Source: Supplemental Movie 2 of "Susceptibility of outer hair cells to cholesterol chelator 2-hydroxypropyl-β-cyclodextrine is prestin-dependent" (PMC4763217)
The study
The authors examine how 2-hydroxypropyl-β-cyclodextrin (HPβCD), a compound that extracts cholesterol from membranes and is known to be ototoxic, acts on the mouse cochlea, and whether prestin, the motor protein specific to outer hair cells, has a part in this. They compare wild-type and prestin-knockout mice.

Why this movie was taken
It follows live tissue directly during treatment. The organ of Corti was dissected from a wild-type mouse, placed in a glass-bottom dish, and HPβCD was added to 10 mM at time 0:00. Single grey-scale panel; no fluorescent marker is mentioned. One frame every 4 s; the printed clock (min:s) runs from 00:24 to 10:08, so all frames are after addition. Scale bar 25 µm. No cells are labelled in the frames.

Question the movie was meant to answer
Does the appearance of cells in the explant change during HPβCD exposure, and if so, which cells, how and when?

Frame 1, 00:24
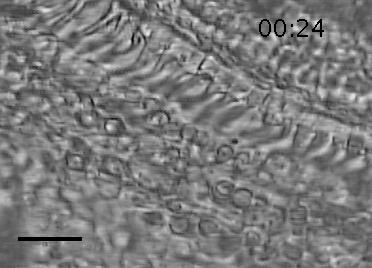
The organ of Corti is the cochlea's sensory strip, where outer hair cells amplify sound-driven vibration and inner hair cells send most of the signal to the brain. The tightly spaced parallel rods crossing the tissue are probably pillar cells, stiff with microtubules, which separate the two hair-cell types. On one side of them, scattered round profiles about 7 µm across fit outer hair cells seen end-on, among Deiters' and other supporting cells. The granular tissue on the other side is probably the inner hair cell and inner sulcus region. These identities rest on anatomy, since nothing is labelled.

Prestin packs the outer hair cell's lateral wall and changes the cell's length with voltage; earlier work shows that membrane cholesterol tunes this motor. HPβCD pulls cholesterol out of membranes, so the experiment asks whether these cells fail, and whether they do so before their neighbours.

At 24 s of exposure, the tissue still holds together: the pillar rods are regular, and several presumed outer hair cells keep thin, closed, rounded outlines without clear blebs or collapse. A few have bright, refractile centres, but without a pre-drug frame these could reflect focal depth or dissection stress as easily as early drug action.

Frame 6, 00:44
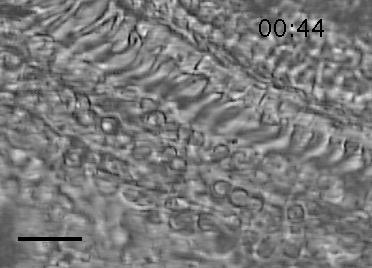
The organ of Corti keeps its architecture through 44 s of HPβCD, with no convincing swelling, bleb or loss of any cell. The pillar rods hold their spacing, and the granular tissue on the presumed inner hair cell side keeps its pattern. Among the presumed outer hair cells, some rounded outlines sharpen while neighbours fade or look open. Because these changes run in both directions as the whole explant shifts slightly, a small change in focal depth explains them better than membrane rupture. The bright-centred cell near the pillars keeps its size, so its refractility is not the start of rapid swelling.

Intact shape does not mean intact cholesterol. In other cells, cyclodextrins can begin removing cholesterol within seconds to minutes, and the drug may still be mixing into the dish. An outer hair cell could lose some cholesterol without changing outline, probably because its actin-spectrin cortex supports the lateral wall.

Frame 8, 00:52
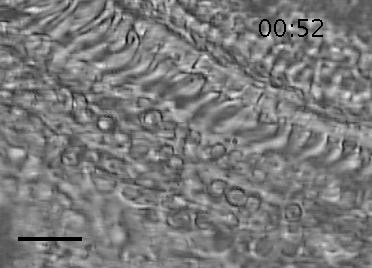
The organ of Corti still shows no convincing response at 52 s. The whole explant moves by about 1 µm, pillar rods and presumed outer hair cells together, so this is tissue settling or stage drift rather than hair cells shortening or pulling away from their supports.

Several presumed outer hair cells now show more complete outlines, including the middle cell of a cluster of three and one beside the pillars that looked open at 44 s. Their diameters barely change, which argues against swelling and supports the earlier view that the open outlines were a focus effect rather than ruptured membrane. One round profile at the edge of the field loses its outline between 48 and 52 s, but the tissue around it changes texture too, so a focus change is likelier than lysis. The bright-centred cell also stays intact and the same size. Any cholesterol loss so far has probably not breached the cells' barrier to ions and water, though function could already be altered.

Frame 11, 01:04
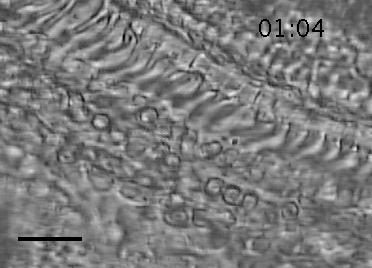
The organ of Corti still shows no convincing cell damage at 1:04, but it no longer seems to move quite as a rigid sheet. Presumed outer hair cells shift by roughly 1.5-2 µm over 12 s, the bright-centred cell furthest, while the pillar rods move about 1 µm. The soft explant is probably flexing or tilting as it settles. Contraction driven by prestin is a weaker explanation, because neighbouring cells move the same way and end-on views cannot show length.

The bright-centred cell gains a fuller rim and a broader, more even centre without getting wider, and the outer two cells of the cluster of three sharpen. The cell beside the pillars looks more oval, which a slight tilt could produce. These gradual changes lack the steady widening or blebbing expected if water were entering through failing membranes. Any cholesterol loss therefore remains structurally silent, with outer hair cells no more visibly affected than their neighbours.

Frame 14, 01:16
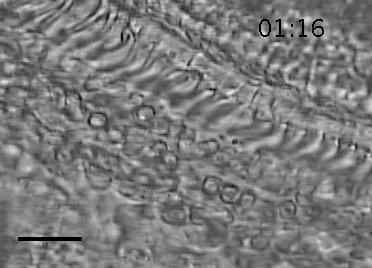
The organ of Corti continues its slow creep with no convincing structural damage at 1:16. Presumed outer hair cells move about 1-1.5 µm in 12 s and most pillar rods somewhat less, all in the same direction. The motion runs mainly along the strip, so the hair cells are not pulling away from the pillars. This fits a soft explant still relaxing or tilting, and gives no sign that drug-treated cells are shortening.

The bright-centred cell gains a darker, more angular rim around its bright interior but stays about 7 µm wide. The cell beside the pillars loses contrast along part of its rim, while the cluster of three keeps its spacing and closed outlines. Such mixed changes still favour focus or tilt over a shared response to cholesterol loss. If water were entering through failing membranes, cells should round up and widen. None clearly does, so their volume control probably still holds, although prestin function could already be altered unseen.

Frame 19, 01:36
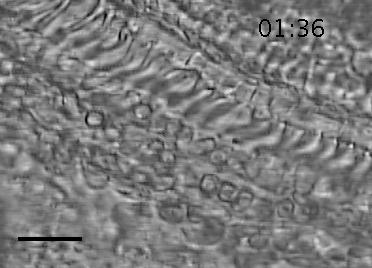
The organ of Corti keeps its structure through 1:36, and its creep appears to be slowing: the bright-centred cell moves only about 1.3 µm in 20 s, and the pillar rods roughly half that. Slowing fits a soft explant settling towards rest better than an active response that builds as cholesterol leaves.

The bright-centred cell loses some central brightness but keeps its angular rim and 7 µm width. A rounded profile between the pillars and the cluster of three gradually gains an outline, and the third cell of that cluster shows a fuller one. These are probably cells entering the focal plane.

Further from the pillars, among probable outer supporting cells, a smooth round profile about 15 µm across becomes better defined. It was already faintly present at 1:16, so a Hensen-type cell coming into focus is likelier than a new bleb, although slow swelling cannot be excluded. No presumed outer hair cell yet shows clear, sustained widening, so any cholesterol loss has not visibly upset their volume control.

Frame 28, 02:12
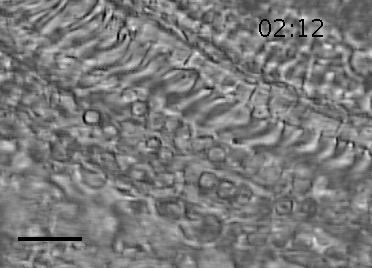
The outer hair cell region still tolerates HPβCD without visible swelling at 2:12, while the explant's creep slows further. Presumed outer hair cells move only about 1.2-1.6 µm in 36 s and most nearby pillar rods hardly at all, so the softer hair cell region is shearing slightly along the stiff pillar row. That fits passive relaxation or tilt, though a small loss of tension in the hair cells or their supports cannot be ruled out.

The bright-centred cell becomes gradually brighter inside, with a heavier, squarer rim, yet stays about 7 µm wide. The cell beside the pillars and one beyond the cluster of three also look more angular, while the cluster's third cell fades. Angular outlines argue against water entry, which should round cells up. Focus or tilt remains likeliest, but early cortical change is possible.

The large, probably Hensen-type profile stays near 15-16 µm wide, which weakens the slow-swelling alternative. Any cholesterol loss has still not visibly broken volume control.

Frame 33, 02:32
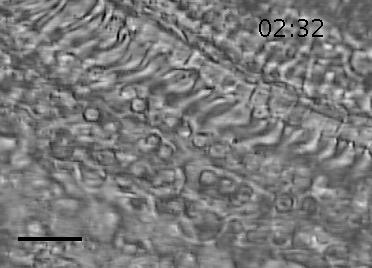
The presumed outer hair cells move in one brief surge toward the pillar row instead of only creeping. Four well-separated cells shift together by about 0.8 µm between 2:12 and 2:24, several times their earlier rate, while the pillar rods hardly move; a smaller surge follows near the end of the interval. Until now these cells had slid mainly along the strip, so my reading that the explant was settling to rest was premature. A shared surge suggests that the soft sheet slipped or flexed as one piece. Loss of tension in the hair cells or Deiters' cells could contribute, but separate cell contractions would not keep them so closely in step.

During the surge a small bright centre appears in a cell of the first row and its neighbour gains an outline, probably because the sheet also changed level. The bright-centred cell dims and its square rim thins, yet it stays about 7 µm wide. The large, probably Hensen-type cell loses definition without enlarging. No cell clearly swells or bursts, so any cholesterol loss remains structurally silent.

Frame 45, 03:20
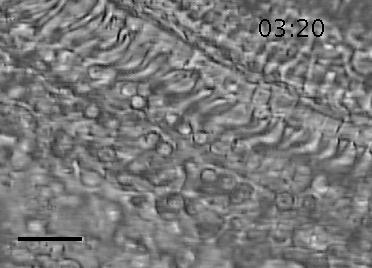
Several presumed outer hair cells nearest the pillars become brighter and more compact by 3:20, with no swelling. The round cell beside the pillar row narrows its bright core from about 4.9 to 4.4 µm as its rim darkens. Two neighbours along the row also brighten, one only 3 µm across its core. Loss of water and denser cytoplasm would produce this change, and a first effect of HPβCD on volume control is therefore possible. A different level of each cell entering focus could look the same, especially so soon after the surge toward the pillars.

Focus gains support from the other cells: the original bright-centred cell, farther from the pillars, steadily loses its heavy rim, and the large, probably Hensen-type cell fades. Neither bursts or collapses, so their fading is not good evidence of lysis. Presumed outer hair cells continue about 1.1 µm toward nearly stationary pillars in 48 s, slower than during the surge. That favours relaxation of the sheet over a contraction that is building, and no cell has visibly lost its membrane barrier.

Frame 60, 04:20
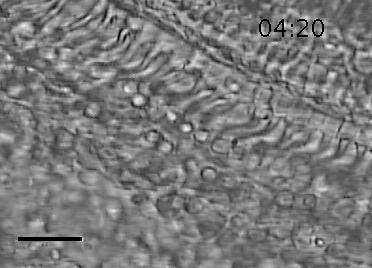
Presumed outer hair cells continue to grow brighter while their bright cores narrow, and none visibly loses its barrier by 4:20. The cell beside the pillars narrows its core from about 4.4 to 3.9 µm, and another farther along the row from nearly 6 to 4 µm. A third, already compact, gains brightness at constant width. These cells lie 7-8 µm apart or more in a line parallel to the pillars, which strengthens the reading that they are first-row outer hair cells. Because the pillar pattern beside them changes little, cell shrinkage or condensation deserves about as much weight as a focus change.

The response is not shared by every cell. The first bright-centred cell stays near 7 µm with a weak rim, and one oval first-row profile closes its outline without becoming dense.

In a large cell on the outer side, probably a supporting cell, a small refractile spot appears by about 3:40 and persists; it could be a granule, droplet or particle. Creep slows to 1 µm or less in 60 s, so no contraction is building.

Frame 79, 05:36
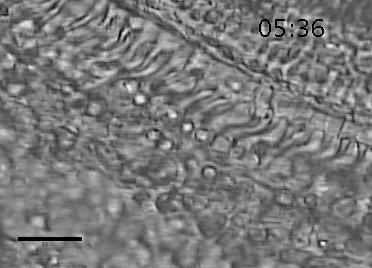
Most presumed outer hair cells that can be followed keep brightening and narrowing, and one changes suddenly. The cell beside the pillars and two neighbours just behind the first row narrow their bright cores to about 3.4-3.6 µm, and an outer member of the old cluster of three follows. Condensing cytoplasm now explains this shared trend at least as well as focus.

The oval first-row cell behaves differently. Having kept nearly the same outline for a minute, it becomes angular and pushes its pillar-facing edge outward by about 1 µm between 5:20 and 5:24, then looks paler and less closed. Cells a few micrometres away hardly change in that 4 s, so focus drift is unlikely. A sudden failure of its cortex or membrane could do this, as could a neighbour giving way.

Outer supporting tissue jolts by about 0.3 µm at 4:48-4:56 without cell loss, so the explant also releases strain in small steps. The refractile spot brightens and jitters while shifting by about 1 µm, as a mobile particle would. The pillar rods keep their order.

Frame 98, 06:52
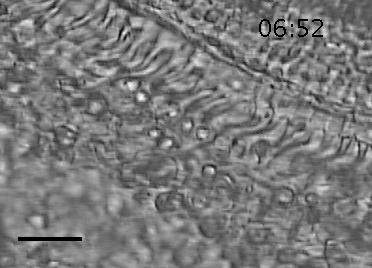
Presumed outer hair cells continue to condense in appearance, each at its own pace, with no new abrupt change up to 6:52. The cell beside the pillars reaches its brightest, with a core only about 3.1 µm across against 4.9 µm four minutes earlier. The two close neighbours behind the first row and the cell from the old cluster also brighten, to cores of about 3 µm. Another first-row cell, bright earlier, instead dims slowly without widening. Such staggered timing is what independent injury of single cells would give, and it no longer argues against condensation; gradual focus change could still add to it.

A bright crescent sharpens at the edge of a profile near the old cluster, and farther along the strip a round cell gains a fuller rim near 7 µm.

The refractile spot in the large outer cell stays bright until about 6:44, then shrinks to a faint streak within seconds, so it dropped out of focus or broke up and did not fade gradually. Creep is about 0.7 µm. HPβCD may have changed cell density by now, but nothing here measures cholesterol.

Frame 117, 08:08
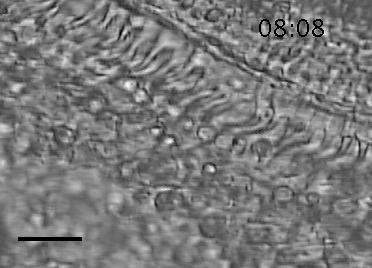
The presumed outer hair cells begin to fail one by one. Within a single minute, several change abruptly, each over only 4-12 s and each at a different moment. At 6:52-6:56 a profile near the old cluster loses its bright crescent and becomes dim and broad. At 7:16-7:24 the brightest cell beside the pillars spreads its core from about 3 to 4 µm, loses peak brightness and turns lumpy. At 7:28-7:36 its neighbour along the row becomes wider, paler and hollow-looking. Another first-row spot suddenly becomes a broad bright patch at 7:36-7:48, and a rounded cell farther out loses its dense side at 7:48-7:56.

Tissue around each cell changes far less in those seconds, so focus drift cannot explain the events. Sudden loss of density after a slow condensation fits rupture of the plasma membrane, with contents leaking out and water entering. Isolated outer hair cells in cyclodextrin often die by membrane rupture [PMC8181405]. Without a dye for leaky membranes, rupture remains an inference. Two cells behind the first row keep condensing, and the pillar rods stay steady.

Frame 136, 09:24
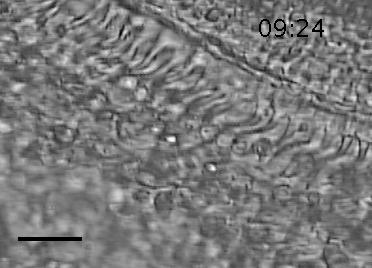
The stepwise failure of presumed outer hair cells continues, more slowly. At 8:44-8:52 a small irregular body right beside the pillars opens into a pale ring about 6 µm across. At 9:16-9:24 one of the two dense cells behind the first row begins to lose its bright core and the dark surround beside it, while its dense neighbour, only about 6 µm away, does not change. That contrast between touching neighbours argues strongly for an event in one cell, most probably its membrane giving way, and against a focus shift.

The surviving dense cells go further along the earlier course. The neighbour's bright core narrows to about 2.8 µm, and that of the cell from the old cluster to about 2.4 µm, both growing brighter. The cells that opened a minute or more ago stay pale and do not regain a dense core or keep enlarging, which fits leaky remains better than continued swelling. One first-row spot fades away gradually with no visible step, so focus or slow leakage remains possible there. The pillar rods stay steady, and the tissue's framework has not collapsed.

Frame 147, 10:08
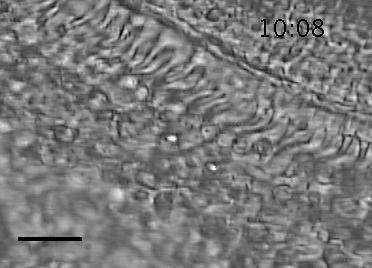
The outer hair cell region ends with a mixture of dense survivors and pale remains, and no further presumed outer hair cell changes abruptly after the last failure. The cell that gave way at about 9:20 finishes losing its bright core, leaving a faint irregular patch. Two others keep small, very bright centres of about 2.7 and 2.3 µm with steady brightness, so they have probably condensed without rupturing yet. First-row cells that opened earlier stay pale, with broad centres near 4.5-5 µm, and show no recovery.

The sheet moves only 0.3-0.5 µm in 44 s and the pillar rods remain in order. The damage therefore lies in single cells and not in a collapse of the sensory strip.

Abrupt loss of optical density after gradual condensation fits membrane failure following cholesterol extraction, but the movie measures neither cholesterol nor leakage. In rodents, HPβCD destroys outer hair cells within hours to a day, depending on route [PMC8181405]; direct exposure of an explant to 10 mM could plausibly act faster.

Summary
Outer hair cells amplify sound using prestin in a cholesterol-sensitive lateral wall, held between stiff pillar cells and softer supporting cells. In this explant, presumed outer hair cells first keep thin, closed rims about 7 µm wide while the tissue slides along the strip. At 2:12-2:24 the hair cell sheet surges about 0.8 µm toward the pillars. From about 2:30, many of these cells slowly become brighter and more compact: one beside the pillars narrows its bright core from 4.9 to 3.1 µm by 6:52. Then about eight change abruptly, one at a time, between 5:20 and 9:24, most of them from 6:52 to 7:56. Several dense cores spread, pale or vanish within 4-12 s and do not recover. By 10:08 two very dense cells remain among pale remnants.

The most likely reading is gradual condensation followed by membrane rupture in single cells. The pillar rods keep their order throughout. Cholesterol, membrane leakage and cell death are not measured.

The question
Appearance does change, chiefly among round cells beside and behind the pillar row, which are presumed outer hair cells. The slow brightening could partly be focus, since outer tissue blurs and the sheet moves. The abrupt steps cannot be general focus drift: at 9:16-9:24 one dense cell begins to fail while its neighbour 6 µm away stays the same.

The companion recording of isolated wild-type outer hair cells in 1 mM HPβCD supports rupture: one cell shortens, widens and abruptly loses contrast at 4:16-4:20. In the companion knockout explant at 10 mM, the clearest sudden changes are mainly drifting particles, with no similar sequence of condensation then opening. Its focal level differs and its outer hair cells are hard to identify, so this only hints at a role for prestin. Small sudden changes also occur in outer tissue here, so selectivity is likely but unproven. There is no untreated control.

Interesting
1. Neighbouring cells fail minutes apart, and slow condensation precedes several of the steps. Each cell may lose cholesterol or repair its membrane at a different rate. Confidence is good that the steps are single-cell events, moderate that they are rupture. Test with a cytoplasmic volume dye and a membrane-impermeant dye in z-stacks, with drug or vehicle.

2. A presumed first-row cell moves about 7.6 µm relative to the pillars by 10:08. More than half occurs by 2:32, mainly along the strip; later motion is mainly toward the pillars. Four cells share the 2:12 surge, so sheet slip is likeliest; lost tension in hair cells or Deiters' cells is possible. Test by three-dimensional tracking before and after drug or vehicle.

3. A refractile spot in a large outer cell appears by 3:40, jitters, then collapses to a streak at about 6:48. It could be a particle, droplet or endosome; low confidence. Test with lipid-droplet and endocytic dyes.

